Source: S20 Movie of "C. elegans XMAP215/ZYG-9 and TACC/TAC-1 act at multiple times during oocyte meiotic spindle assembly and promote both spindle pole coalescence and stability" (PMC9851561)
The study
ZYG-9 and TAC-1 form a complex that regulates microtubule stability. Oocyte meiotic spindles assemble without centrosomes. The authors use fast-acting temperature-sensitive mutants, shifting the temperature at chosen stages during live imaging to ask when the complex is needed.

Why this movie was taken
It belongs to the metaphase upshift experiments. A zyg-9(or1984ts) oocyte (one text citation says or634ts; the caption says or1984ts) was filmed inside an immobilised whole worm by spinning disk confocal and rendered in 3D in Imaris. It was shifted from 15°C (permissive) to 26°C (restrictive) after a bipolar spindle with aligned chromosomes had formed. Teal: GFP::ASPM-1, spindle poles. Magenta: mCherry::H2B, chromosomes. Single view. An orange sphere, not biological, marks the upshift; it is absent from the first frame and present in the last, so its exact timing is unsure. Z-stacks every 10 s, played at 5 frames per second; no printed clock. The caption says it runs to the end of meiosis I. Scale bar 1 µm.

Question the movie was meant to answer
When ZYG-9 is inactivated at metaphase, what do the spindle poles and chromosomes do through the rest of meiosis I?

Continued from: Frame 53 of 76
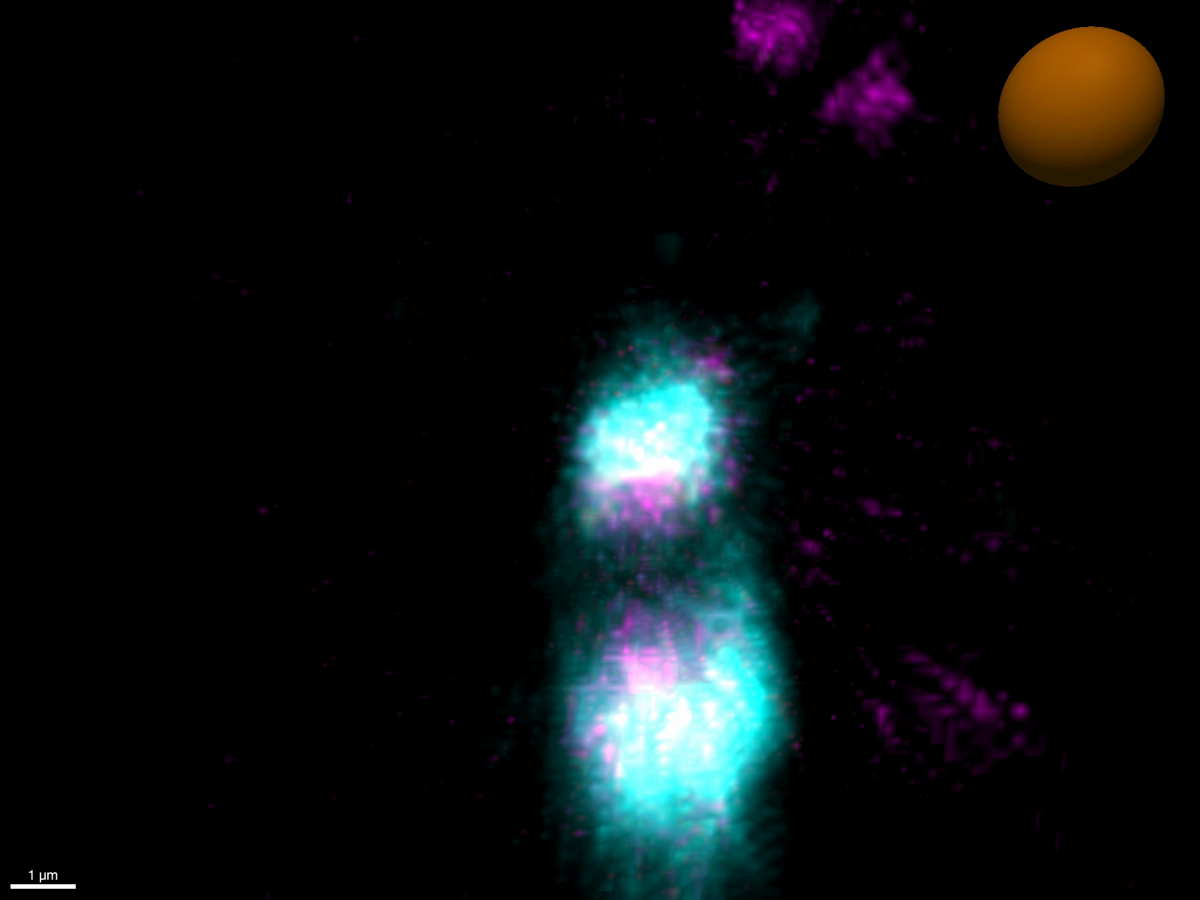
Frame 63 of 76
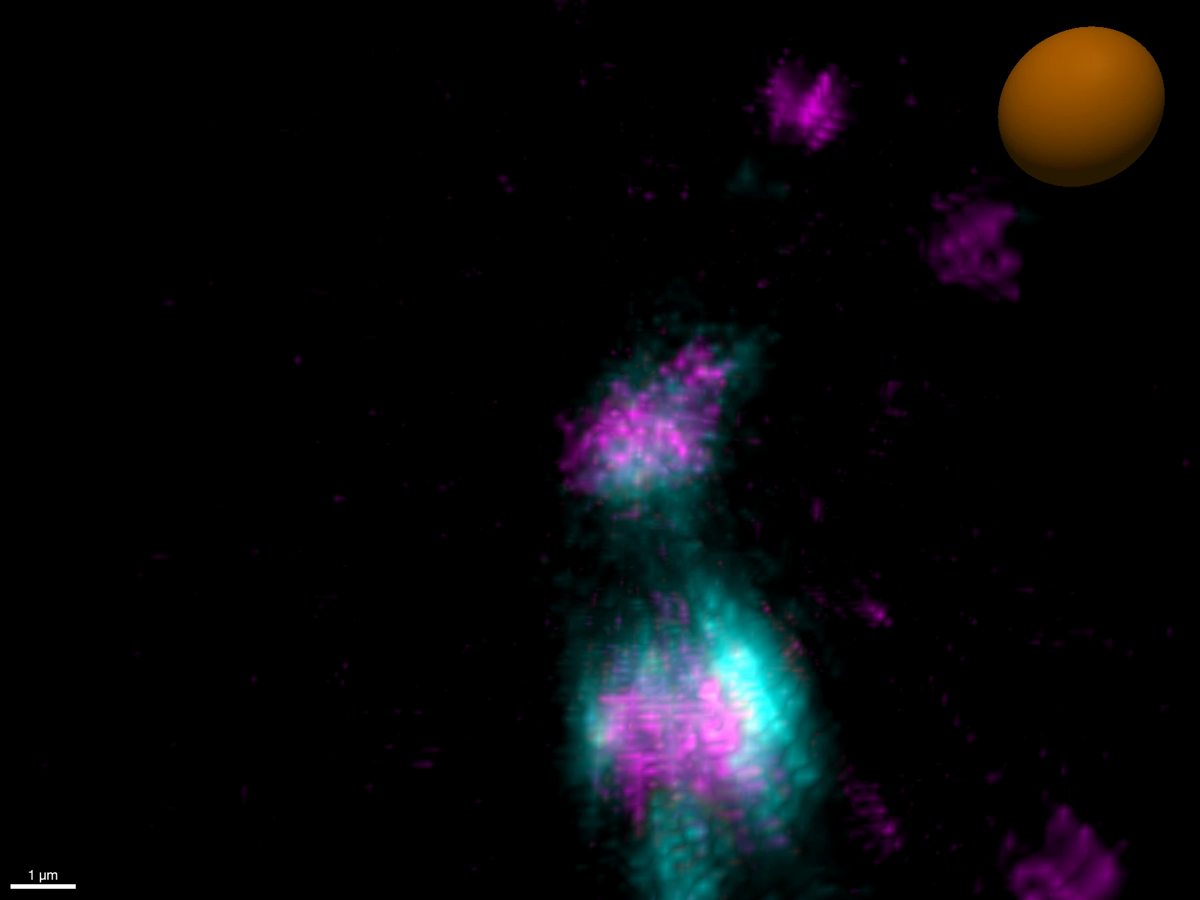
Anaphase I continues, with the chromosome sets reaching and slightly passing the former pole positions while the poles dissolve around them. The set centres, roughly 3–4 µm apart as the interval began, reach about 4 µm by 30 s and about 5 µm by 70–80 s, ending near 4.7 µm as the view fluctuates. The poles were 3.8 µm apart at their closest and about 4.5 µm when the interval began. Movement to the poles therefore explains most of the separation so far, and a small outward movement has been added. In other work, the change from anaphase A to B comes when sets are about 2.5 µm apart; central-spindle microtubules then push them outward as pole remnants disassemble (PMC5684144), which fits what happens here.

At the stray's pole, ASPM-1 fades from a bright cap to faint remnants while H2B stays distinct, so depth alone is unlikely to explain the loss. At the other pole, ASPM-1 becomes an uneven shell around the chromosomes, with an outward tail. Minus ends are probably no longer tightly gathered, as in normal anaphase, so this need not reflect ZYG-9 loss.

Faint ASPM-1 still links the sets, probably marking remaining spindle microtubules. The excluded H2B spot now forms a lobe touching its set, suggesting the moving chromosomes caught up with the stray, though overlap is possible.

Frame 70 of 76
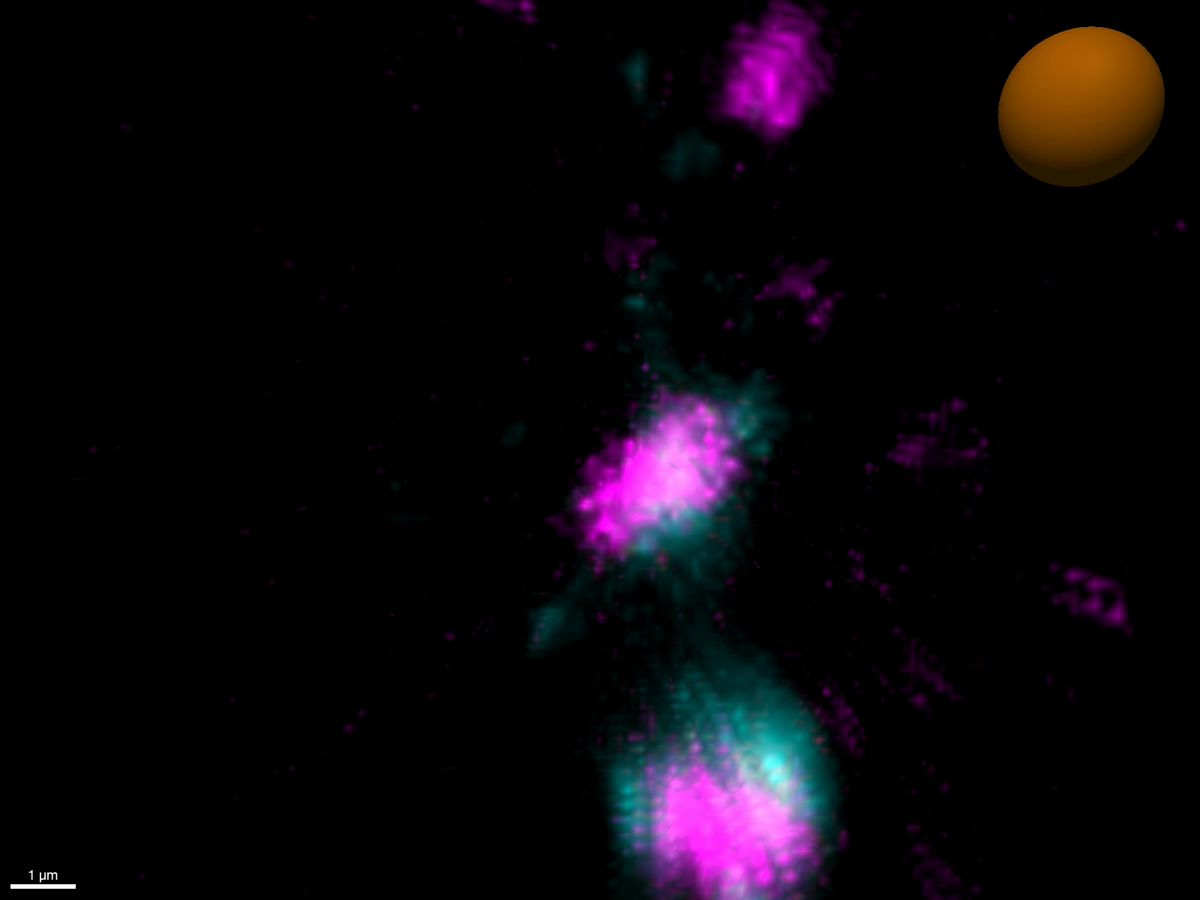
Anaphase I is now in its late phase: the two chromosome sets are well apart, while the remaining spindle between them thins. Set spacing fluctuates between about 4.5 and 5.6 µm, with the last values near 5.5 µm. That is about 1 µm more than the pole spacing early in anaphase and more than 1.5 µm beyond its minimum, so the sets have moved past the old pole sites, as expected when a central spindle pushes them apart in anaphase B. No H2B bridge or laggard is evident between them, and neither set shrinks measurably.

The lobe attributed to the stray bivalent blends into the set on its side, which becomes a smooth, slanted oval about 2.5 by 1.5 µm. This supports the stray joining that set. If both its homologs went there, the division would be unequal, but chromosomes cannot be counted here.

ASPM-1 remains as faint remnants around that set. Around the other, the shell persists, strongest on the inner flank, with a dim link between the sets, probably residual microtubules. Its outward tail appears only in some views. Without a membrane marker, polar body formation cannot be judged.

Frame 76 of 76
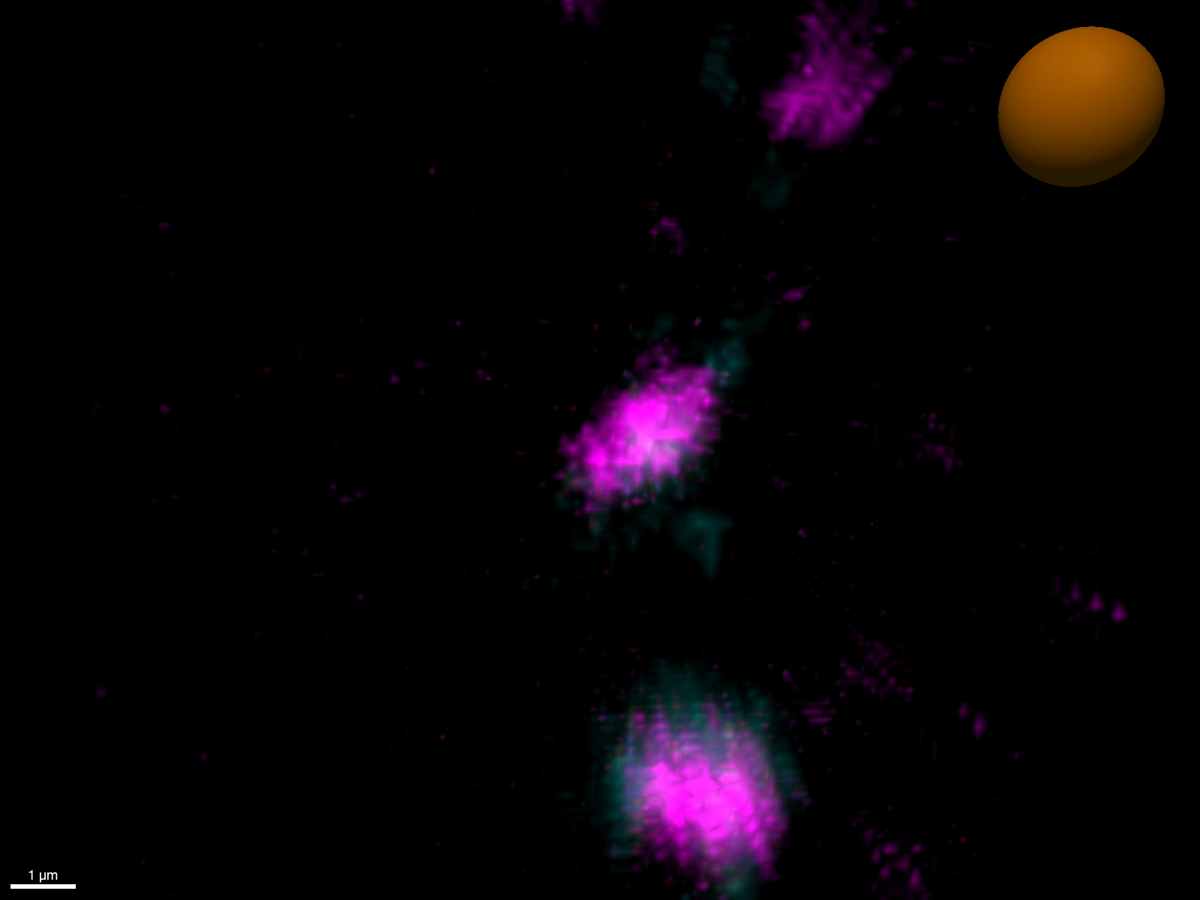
The oocyte is finishing anaphase I by dismantling what remains of its spindle, while the two chromosome sets stay apart. Their spacing fluctuates between about 4.7 and 5.9 µm without a trend and ends near 5.5 µm, so separation has essentially stopped. The dim ASPM-1 link between the sets is lost within about 40 s, leaving only a small patch. The shell around the set opposite the stray's pole fades to a thin fringe, strongest toward the midzone. H2B stays bright there, so depth alone does not explain the loss; spindle disassembly probably does, though GFP bleaching may add to it.

Both sets remain compact, with no laggard between them. A separate H2B mass beyond the stray's set persists without joining it and may be a neighbouring nucleus.

Overall, after the metaphase upshift, the poles held and the spindle shortened, but chromosomes lost alignment; homologs still separated into two sets. One movie without a control cannot establish that ZYG-9 loss caused the misalignment, and neither equal segregation nor polar body extrusion is shown.

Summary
C. elegans oocytes segregate chromosomes on a centrosome-free spindle whose poles form by gathering microtubule minus ends. In other work, ZYG-9 with TAC-1 regulates the stability of these microtubules. This oocyte began with two ASPM-1 poles and a ragged chromosome plate, and the upshift marker appeared by about 10 s. Pole spacing rose from about 5–6 to 8.4 µm within a minute, then fluctuated mostly between 8 and 9.8 µm while alignment worsened. An apparent bivalent moved beside one pole by 160–170 s, and the remaining chromosomes formed uneven columns by 230 s. From about 270 s the spindle shortened, reaching roughly 4 µm near 440 s, with both poles coherent. Homologs began parting around 420–440 s and formed two sets by 520 s. The sets first moved to the pole positions and then about 1 µm beyond them, while the poles dispersed around the chromosomes. The ASPM-1 link between the sets was lost by the end (750 s), when the sets were about 5.5 µm apart. Changing tilt makes individual lengths uncertain.

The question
The movie answers this partly. After the upshift, both poles persisted without clear splitting through metaphase (frames 7–42), so bipolarity did not need newly active ZYG-9 here, if inactivation was effective. This differs from acute ZYG-9 depletion, which splits preformed poles within minutes (PMC9757581), and from a sister movie of the other zyg-9 allele upshifted at metaphase, where an extra ASPM-1 pole appears. Chromosomes lost alignment: one apparent bivalent sat beside a pole (frames 18–24), far outside the roughly 0.5 µm from the equator seen in normal metaphase (PMC10329006), and was not visibly recaptured during shortening (frame 35). Anaphase still proceeded, with a bridged separation (frames 43–45) resolving into two sets (frame 53) as poles dispersed (frames 63–76). The movie cannot show whether ZYG-9 loss caused the misalignment, because it has no matched control and the starting plate was already ragged, with a clump jutting out early. It also cannot show chromosome counts or polar body extrusion.

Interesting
1. The apparent stray bivalent stayed on one pole's flank for minutes, anaphase began without visible realignment, and the stray probably merged with the nearby set. Both its homologs may have gone to one side. Whether anaphase was delayed cannot be judged without a control. I am moderately sure it strayed, but unsure of its fate. Marked individual chromosomes, with and without checkpoint genes, would test this.

2. Pole spacing rose by about half within a minute of the upshift, before shortening. Two other zyg-9 oocytes upshifted at metaphase in this study show a similar rise of roughly 40–50%, so it is less likely to be chance tilt in one oocyte. It could be real lengthening, continuing spindle maturation or a focus shift on warming; acute ZYG-9 depletion shortens spindles instead (PMC9757581). Confidence in a ZYG-9 cause is low. Three-dimensional pole distances in control oocytes upshifted at metaphase would decide.

3. The poles dispersed unequally in anaphase: ASPM-1 faded sooner at the stray's pole and lingered as a shell at the other. This could reflect cortical versus cytoplasmic position, or the stray itself. I am fairly sure of the difference, but not its cause. A membrane marker and ASPM-1 quantification in controls would help.

